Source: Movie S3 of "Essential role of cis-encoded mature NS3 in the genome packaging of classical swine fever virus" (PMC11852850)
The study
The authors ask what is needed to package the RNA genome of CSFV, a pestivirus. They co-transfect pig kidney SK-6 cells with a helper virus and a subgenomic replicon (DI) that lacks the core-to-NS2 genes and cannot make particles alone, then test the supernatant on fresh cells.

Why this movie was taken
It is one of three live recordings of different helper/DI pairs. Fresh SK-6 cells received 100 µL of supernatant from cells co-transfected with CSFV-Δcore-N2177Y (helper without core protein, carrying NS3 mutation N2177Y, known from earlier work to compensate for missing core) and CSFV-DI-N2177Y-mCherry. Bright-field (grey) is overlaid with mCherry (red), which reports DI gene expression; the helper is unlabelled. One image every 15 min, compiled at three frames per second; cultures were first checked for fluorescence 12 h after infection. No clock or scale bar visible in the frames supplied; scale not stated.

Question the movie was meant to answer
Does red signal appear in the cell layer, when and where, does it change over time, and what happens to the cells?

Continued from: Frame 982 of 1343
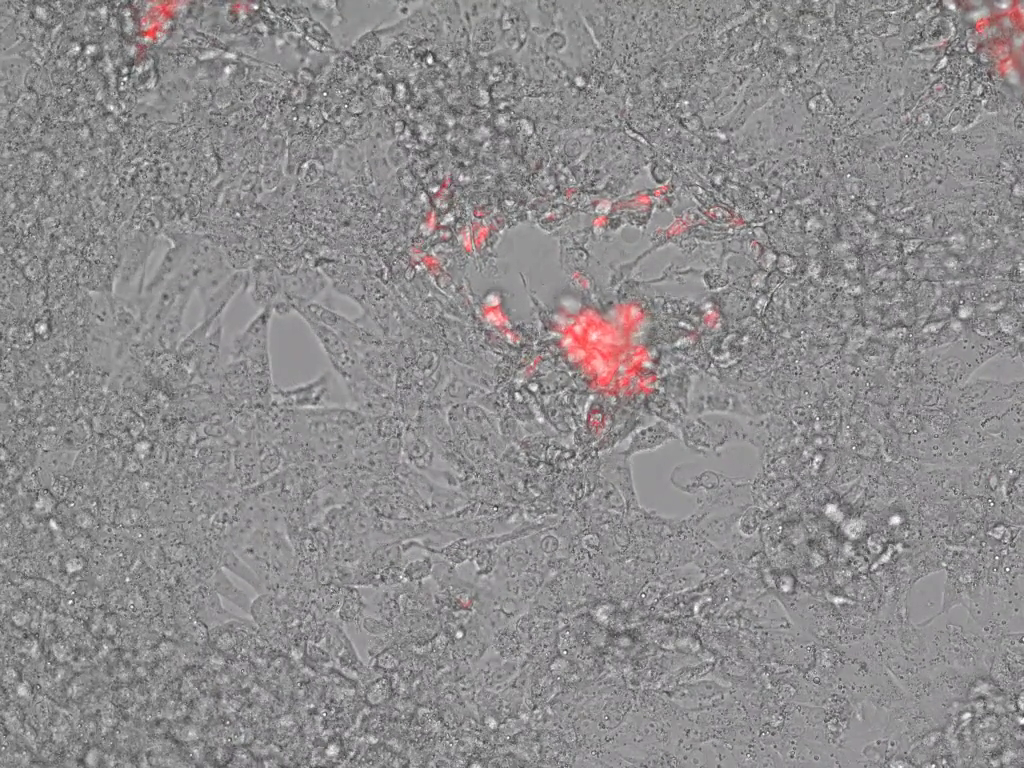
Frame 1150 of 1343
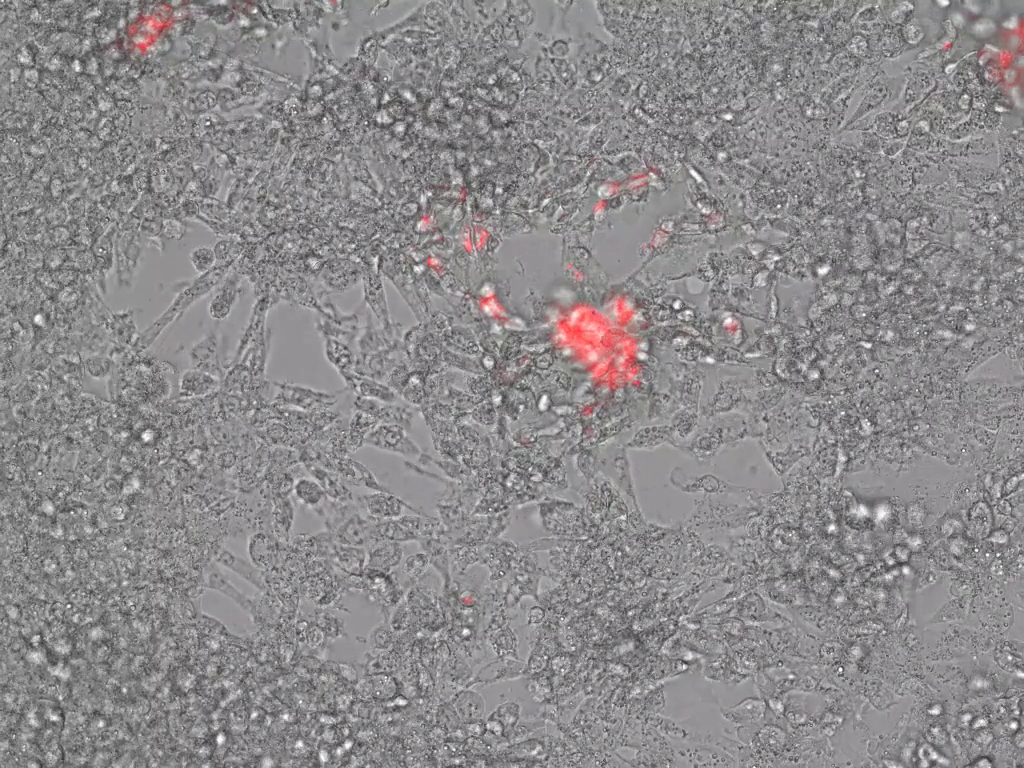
DI gene expression in the SK-6 cells has stopped expanding and is slowly declining. Over about nine hours, mCherry in the central mound falls by about a fifth though it stays strong, known rim sites persist but weaken, and no clear new site appears. That gives no evidence of a fresh round of particle spread, although infected cells below detection would be missed. The upper-left cluster does not dim in step with the mound, so bleaching alone is an unlikely cause. Just below the mound, the rounded DI-positive cell loses its outline early, leaving mCherry in thin strands and then small spots. It may have stretched, fragmented or moved partly out of focus.

The layer itself deteriorates more widely. To the left, mCherry-dark cells draw into narrow, radiating strands as gaps open and enlarge. Refractile round and spindle cells accumulate beside the mound, consistent with detachment stress and perhaps death. Above it, one DI-positive cell remains tethered to the mound by a long process while the gap widens around it. Free NS3 from the DI could contribute locally, but the distant, mCherry-dark retraction also fits tissue tension, culture ageing or unlabelled helper infection.

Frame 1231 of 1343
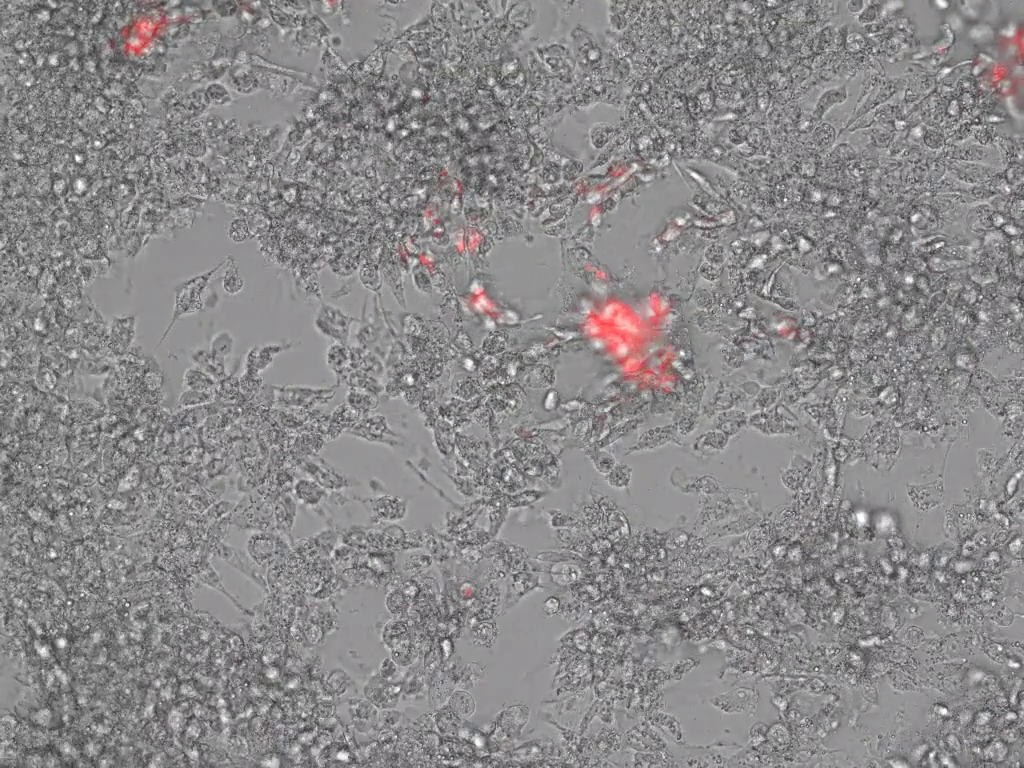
The SK-6 layer is probably failing mechanically, as cell connections give way faster than cells can re-spread. Over a little more than four hours, narrow mCherry-dark cells to the left lose their long attachments. The neighbouring gaps merge, stranding a spindle cell. Below the mound, a cell's thin tether withdraws and that gap extends sideways.

In the last hour and a half, the central DI-positive mound, nearly stationary until then, slides rightward with increasing speed as an opening appears along its lower-left flank. The small mCherry-bearing cell to its right moves the same way, while the rim cell to its left moves slightly apart and the distant layer stays still. This uneven, accelerating movement favours tissue tension pulling on a weakening anchorage over independent crawling.

DI expression gains no convincing new site. The mound's lower mCherry spreads into thinner patches, probably because cells are being pulled apart, although loss or defocus could contribute. Because the dark cells also fail, visible DI expression cannot alone explain the damage; unlabelled helper or culture ageing remain possible.

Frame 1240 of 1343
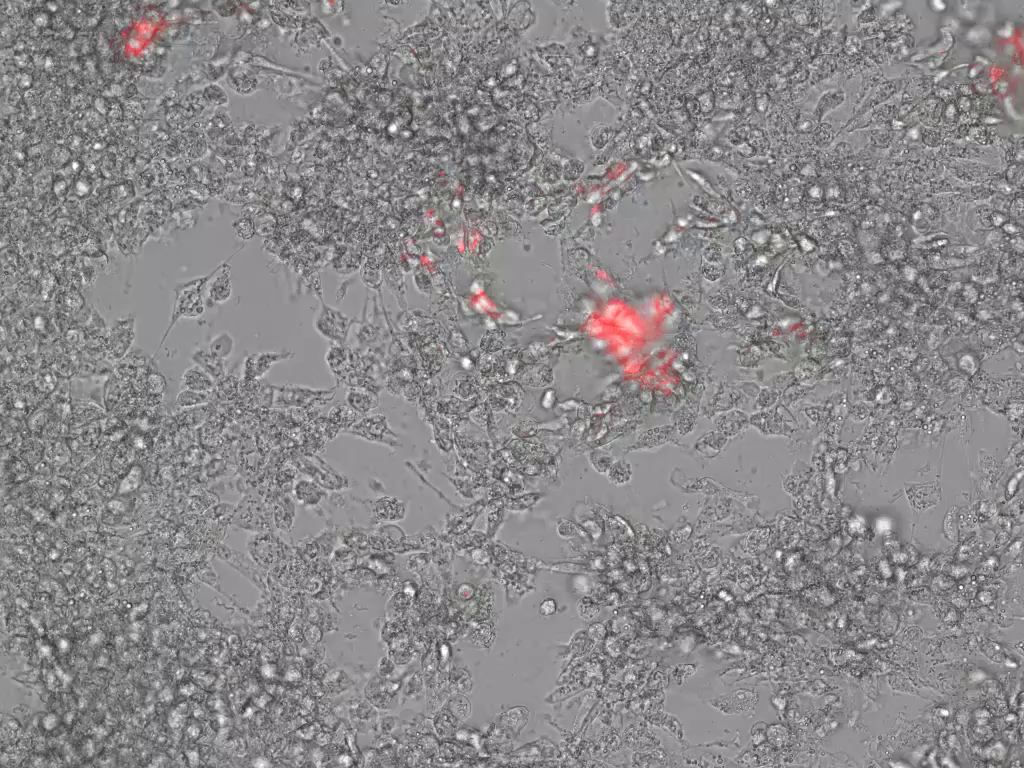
The SK-6 layer keeps tearing at weak points. Over what is probably 15 to 30 minutes, the mCherry-dark cluster below the mound pulls in its left margin. A flat cell there narrows into a taut spindle reaching the neighbouring island, and a rounded cell is left exposed beside it. This opens a wider path between two gaps, as expected if contraction outlasts adhesion. Not all cells are failing: in the large left gap, the stranded spindle cell's small companion draws closer and lengthens against it, so these cells probably still remodel their actin and adhere.

The DI-positive mound now holds its new position, which suits a brief release of tension rather than sustained crawling. When focus briefly rises, its mCherry resolves into separate rounded cells above the blurred flat layer, so the diffuse patch is a stack of several DI-expressing cells. DI expression gains no lasting new site; small brightness changes follow focus.

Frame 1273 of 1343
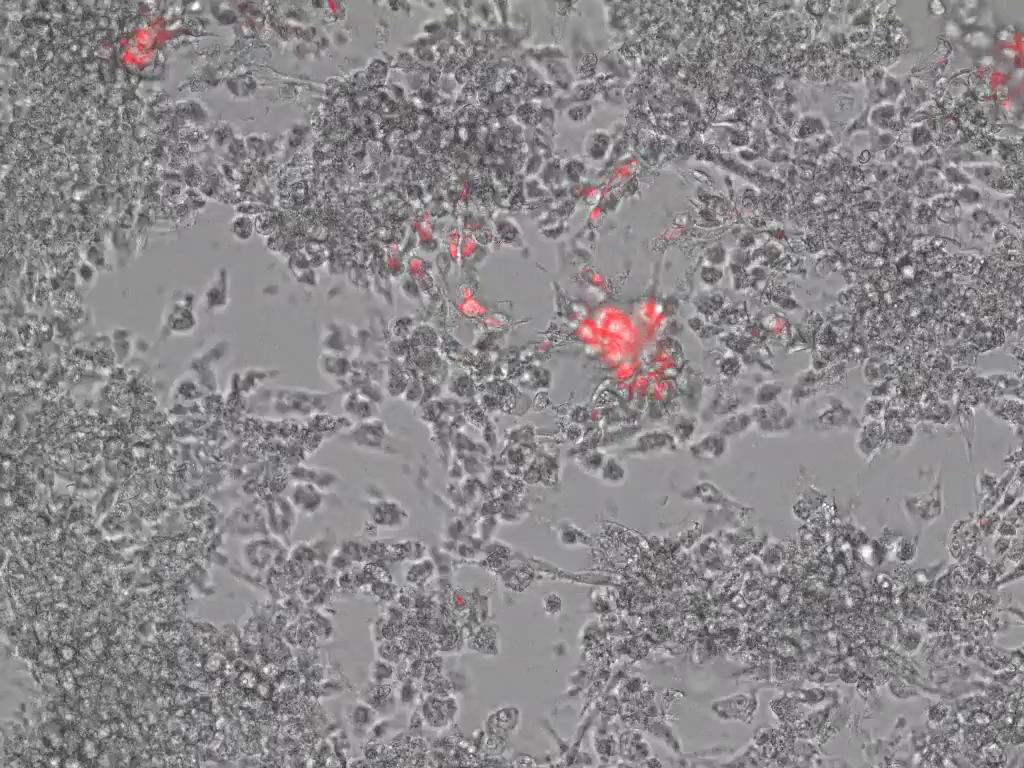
The SK-6 layer loses another load-bearing link, this time among mCherry-dark cells. Over about an hour and three quarters, a column of cells rising from the dark mass to the lower right first stretches into a slanting chain joined to the layer above, then parts. The upper piece, briefly drawn to a tapered tail, pulls back into the upper margin, while the lower cells bunch into a compact mound. The gaps on either side now form one. Both halves withdrawing from the break suggests actomyosin tension exceeded the strength of their junctions; helper infection or culture ageing could have weakened them.

The DI-positive mound slips back by roughly a quarter to a third of its earlier rightward slide, as if the pulls on its two sides were settling. Focus rises again at the end, so its mCherry resolves into rounded stacked cells and flat cells look darker and shrunken, which should not be read as sudden death. Faint mCherry specks on the right rim of the upper gap sharpen with that focus change. Cells on this rim have carried mCherry for many hours, so the specks are known sites seen again rather than DI spread.

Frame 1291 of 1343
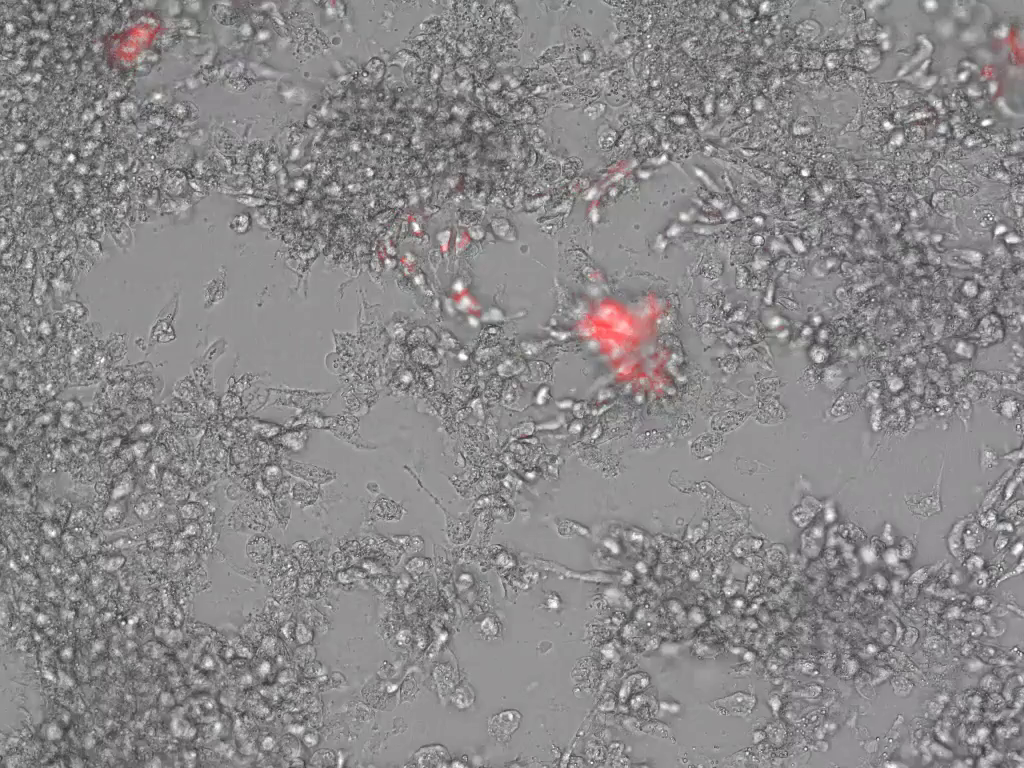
The SK-6 layer is essentially holding its shape over about an hour. Islands, strands and the two halves of the recently parted column keep their places, so no further link clearly fails. Focus drops, rises and drops again, and each time it is low, cells that looked dark and shrunken show broad granular cytoplasm, visible nuclei and thin, irregular margins. Many mCherry-dark cells bordering the gaps are therefore still attached and spread, which makes sudden mass death unlikely. Some gap edges are also narrower than they seemed.

The DI-positive mound stays put, its mCherry turning diffuse as its stacked cells leave focus, so this is not loss of DI expression. The weak specks on the right rim of the upper gap, and the lone DI-positive cell well below the mound, fade and return at the same sites with focus, so both lie in raised cells. A small rounded cell at the lower right, beyond the parted column, also shows weak mCherry each time focus is high. It is probably a further DI-positive cell in a region that looked dark, though when it was infected is unknown, so it does not show new spread.

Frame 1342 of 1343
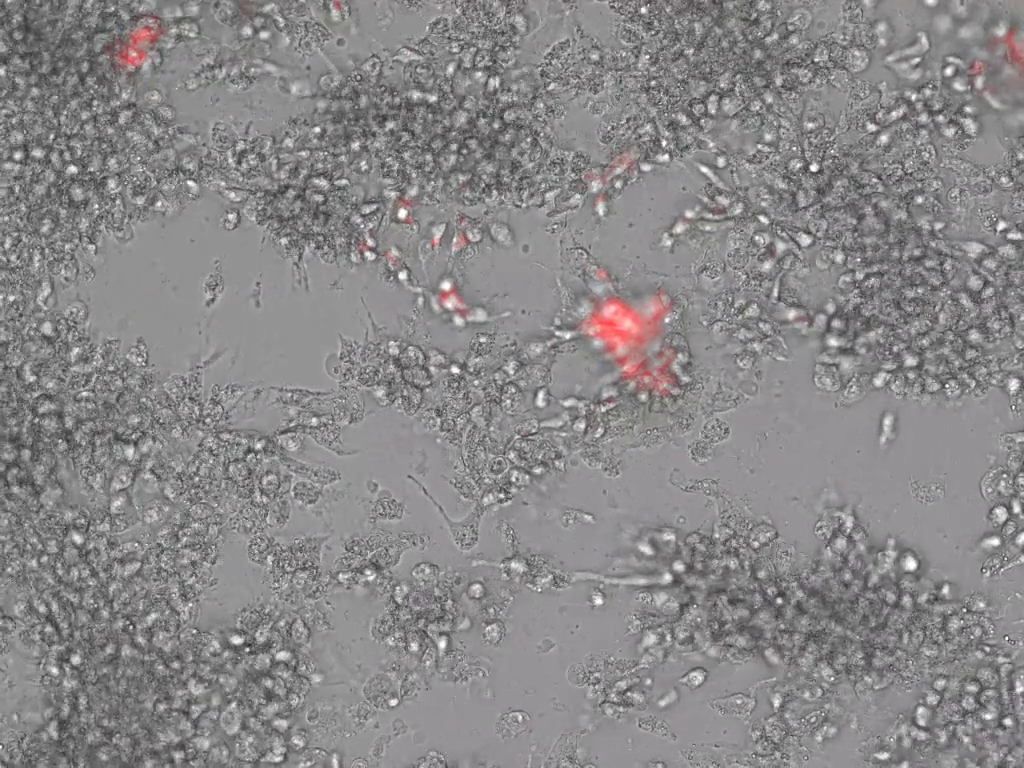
The SK-6 layer ends the movie still breaking apart. Over about two and three quarter hours, mCherry-dark cells right of the DI-positive mound give way in turn. At the lower margin of the upper-right mass, a cell stretches a tapered tail, then shortens while the margin compacts behind it. A bright, spindle-shaped cell is left alone in the gap. Just below the mound, two granular cells joined by a narrow bridge recoil into rounded bodies. A thinly tethered flat cell later fades, perhaps thinning, lysing or leaving focus. Pull followed by recoil again suggests contraction outlasting adhesion.

mCherry holds steady in the mound, though well below its earlier peak. Faint signal at the top edge and in refractile cells right of the mound comes from sites that were already DI-positive many hours before, so it is persistence in raised or drifting cells rather than late spread. The lone cell well below the mound is barely detectable at this focus.

Overall, the movie supports coreless DI delivery, with strong expression arising late in few places. It does not prove repeated spread, and dark-cell damage leaves its cause unresolved.

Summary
The movie contains 288 separate images, each lasting about 4.7 frames, so at one image every 15 minutes it covers about 72 hours; its start relative to infection is not stated. In known pestivirus biology, delivered positive-strand RNA is translated, and NS3 to NS5B then copy it. DI-encoded mCherry therefore reports delivery plus expression.

The SK-6 cells begin as an attached, mCherry-dark sheet. Near-background signal recurs at one central site from about 3 hours, and cells there round into a mound by about 9.5 hours. Expression stays weak, falls below detection at about 19 hours, returns by about 32 hours, then roughly doubles every hour from about 37 hours. Between 40 and 42 hours, cells along the upper gap rim, in both upper corners and at one lower site also become positive. The mound's signal peaks near 47 hours, then declines slowly to less than half by the end, partly through focus changes.

From about 37 hours, and increasingly after 50, cells retract, lose links and gather into islands while gaps merge, most rapidly after 62. Contraction outlasting adhesion is the likely mechanism, but its trigger is unknown.

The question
The movie answers partly. mCherry does appear: doubtfully at frames 16–349, convincingly at 685, and strongly at 814 in the central mound and scattered sites. It persists to frame 1342 with little convincing expansion. This supports delivery of DI RNA without core, presumably in particles using N2177Y, which is known to rescue core-deleted CSFV at titres some 30-fold below wild type (PMC3310793). At its peak, signal covers about 2% of the field, against about 24% with wild-type helper and unmutated DI, and about 5% with wild-type helper and the N2177Y DI, in the paper's other two recordings. These are single fields, so the order is suggestive only. No recording excludes carried-over transfected cells or RNA, and none shows coreless packaging without N2177Y.

Repeated particle spread is unproven. Three days leave time for more than one infection cycle, and the nearly simultaneous late sites could be a second round from the first weakly positive cells, but late detection, division and migration also fit. The layer breaks up (frames 982–1342), but mCherry-dark cells retract too, so damage cannot be assigned to the DI.

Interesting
1. DI expression idles for some 35 hours, then rises smoothly and steeply between frames 685 and 814, at scattered sites within about two hours of one another. A synchronous second wave of infection, or a shared change such as helper co-infection, could explain this. The wild-type helper/N2177Y DI recording also shows a late steep rise, at about 54 to 59 hours. Confidence in the rise is high, low for its cause. Test: fixed-exposure imaging with single-cell DI and helper RNA counts, and neutralizing antibody added before the rise.

2. mCherry-dark cells retract and recoil far from the DI-positive mound (frames 1150–1342). Unlabelled helper, culture ageing over three days or tension passed through the sheet could be responsible. The wild-type helper/N2177Y DI layer opens no comparable gaps in the same time, which argues against age alone, although its density and focus differ. Confidence is high for retraction, low for cause. Test: mock and helper-only cultures, staining for NS3 and E2, and myosin inhibition.

3. The DI-positive mound keeps clear mCherry for about 28 hours after frame 814, although cytopathogenic CSFV largely destroys an SK-6 layer within 48 hours of RNA transfection (PMC8310069). These cells may tolerate NS3, or neighbours may shelter them; its slow decline may reflect some cell loss. Confidence is moderate that the mound persists, low that individual cells survive, because stacking hides borders. Test: nuclear tracking with viability and caspase reporters, comparing crowded and sparse cells.

